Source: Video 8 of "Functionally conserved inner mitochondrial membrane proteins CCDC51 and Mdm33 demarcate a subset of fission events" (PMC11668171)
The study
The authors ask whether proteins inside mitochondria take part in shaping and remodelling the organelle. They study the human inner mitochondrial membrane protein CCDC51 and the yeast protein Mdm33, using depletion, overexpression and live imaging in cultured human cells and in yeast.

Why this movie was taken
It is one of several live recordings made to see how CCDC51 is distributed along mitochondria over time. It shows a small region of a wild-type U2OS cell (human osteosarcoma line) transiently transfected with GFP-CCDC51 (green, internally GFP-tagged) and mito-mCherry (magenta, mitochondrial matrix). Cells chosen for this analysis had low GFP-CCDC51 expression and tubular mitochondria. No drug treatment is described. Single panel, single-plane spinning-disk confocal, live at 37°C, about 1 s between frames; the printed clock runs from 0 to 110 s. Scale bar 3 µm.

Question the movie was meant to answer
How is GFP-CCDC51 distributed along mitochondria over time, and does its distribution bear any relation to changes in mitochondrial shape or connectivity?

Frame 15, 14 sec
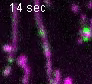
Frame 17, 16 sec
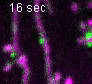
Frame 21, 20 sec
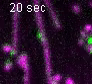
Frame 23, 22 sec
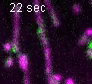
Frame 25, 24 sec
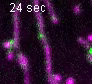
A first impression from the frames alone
A travelling CCDC51 focus becomes anchored about 40 s before the tubule divides there. Seen: the focus moves roughly 2 µm along the tubule by 14 s, meets a weaker patch at 17-18 s and shifts back and forth. From about 25 s it brightens and stays within about half a micrometre until after the cut at 68 s, although the tubule bends, straightens and thins around it. When the tubule parts, the upper end recoils about 1 µm but the CCDC51-bearing end hardly moves. Inference: an inner-membrane assembly may switch from mobile to captured, perhaps coupled across both membranes to ER, actin or a microtubule, and capture may come before constriction. The unequal recoil fits an external anchor at or near the focus. This would make arrest, rather than mere presence, the state linked to division, and could explain why earlier passage left the tubule intact.

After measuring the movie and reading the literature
A CCDC51 spot travels, stops, then mitochondrion divides
In one division event, a bright spot of the inner-membrane protein CCDC51 ran about 2 µm along a mitochondrion, met a fainter patch coming the other way, stopped, and sat where the tubule thinned and broke about 43 s later; that it was tied to something outside the mitochondrion is not supported.

What cannot be tested comes first. This is one event (1 of 1 here; 1 of 3 comparable U2OS movies show the full sequence), chosen because it divided. No DRP1, ER or cytoskeletal marker was imaged. Whether arrested foci divide more often than mobile ones is therefore untested, and so is any cause.

What is seen is clear. GFP-CCDC51 runs about 2 µm down the tubule in 8 s, reverses over 0.65 µm, and from about 25 s is confined. Its rms step falls from 0.27 to 0.07 µm, and in the last 23 s before division it keeps within 0.21 x 0.13 µm. The tubule parts at 68 s just above it. The upper end withdraws at least 0.45 µm; the focus-bearing end stays within 0.12 µm for 14 s, then moves 0.39 µm.

Two findings change the first reading. A fainter CCDC51 patch with a matrix bulge climbs from below and reaches the focus at about 15-20 s, when it stops and turns back. And the order 'capture before constriction' fails as stated: an unusual matrix dip beside the focus appears at frames 18-20, before confinement. Only 1% of equal windows elsewhere were as low in frames 18-24. It was absent around the travelling focus, and the future site showed only a shallow gradient beforehand. Deeper depletion at the focus, 0.95 to 0.66 of its flanks, does follow arrest. Brightening at arrest is marginal; the clear rise is in the last 4 s.

The external anchor is weak. Of three surviving focus-bearing ends, one stays put (this one); in V7 it retracts 1.3 µm and in V10 it moves about 0.8 µm. Long immobility before division holds in 2 of 3 movies: V6 and V8, while V7 drifts 1.5 µm and still divides. Arrest is not sufficient: 0 of 2 persistent foci on the neighbouring mitochondrion divide.

The paper counts foci at 28 of 78 fissions and shows this event in Fig. 5B, but only from about clock 24 s, after the focus has stopped. I found no text on arrival, and Figs 3, S3 and S4 are stills. The nearest known result is outer-membrane DRP1, which scans, stalls at preconstricted sites and divides, or stops abruptly. Left as new is one example of this sequence for an inner-membrane protein, with a second patch arriving at the stop. CCDC51 may simply be held at a DRP1 site.

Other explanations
(a) Meeting the second patch and bulge stops the focus and starts the local change (about 20%, compatible with the best explanation). For: convergence, reversal and the dim zone all fall at frames 15-20. Against: no clear step up in green at the meeting; 1 of 1 event, so coincidence is possible.
(b) Chance arrest with no role for stopping (about 15%). For: one selected event; 0 of 2 persistent foci beside it divide. Against: focus held 43 s within 2-3 px of the break; paper finds 28 of 78 fissions marked v 5 expected.
(c) The focus first rides on a neighbouring thin structure and joins the tubule (about 8%). For: it lies 1.7-2.0 px left of the tubule axis in the same channel in frames 12-25 and 0.6 px or less from 26. Against: video chroma compression and tubule bends are of similar size.
(d) Green-to-magenta codec bleed makes the matrix dip. Unlikely (about 5%): the similarly bright travelling focus shows matrix 1.01-1.02 at its position.
(e) Sliding of the whole tubule (under 5%): focus and bulge move oppositely.
(f) Drift or repeated frames (under 2%).
(g) For recoil only: unequal pull, drag or attachment of the two tubules (about 85%).

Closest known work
PMC13364638 (opened by passages), nearest: DRP1 oligomers with MID49 diffuse along mitochondria, stall at preconstricted sites, then division. Same: move, stall, divide. Differs: outer-membrane proteins; no hit for CCDC51 in my search of it. 
PMC4755738 (opened by passages): motile Drp1 puncta (about 47 nm/s) stop abruptly and engage in fission, puncta merge, many stable puncta never divide. Same: stop then divide, merging, non-productive foci. Differs: outer membrane; slower than ~0.2 µm/s here.
PMC11668171 (source, opened): foci mark fission; no arrival described.
PMC5472732 (opening only): inner-compartment constriction primes division. PMC10998583 (opening only): tension-driven fission. PMC7478960 (opening only): nucleoids linked through MICOS to Miro1/KIF5B.
Left as new: one example of the move-stall-divide sequence for an inner-membrane protein, with a second patch arriving at the stop.

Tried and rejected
Drift and duplicates. Whole-tubule sliding. External anchor as a rule: 1 of 3 for, 2 of 3 against. Arrest as sufficient: 0 of 2 neighbouring persistent foci divide. Brightening at arrest: marginal. Clearly preconstricted site before arrival: not found, shallow gradient only. My earlier doubt that the early minimum was just a window effect: removed by equal windows elsewhere. Codec bleed as the cause of the dip: no dip at the moving focus. Two failed control tracks: first upper-left track (redone in 32); V10 green peak jumps to other objects at frame 23 and later, so only frames 16-20 used. V7 far-end position could not be read cleanly from the column test.

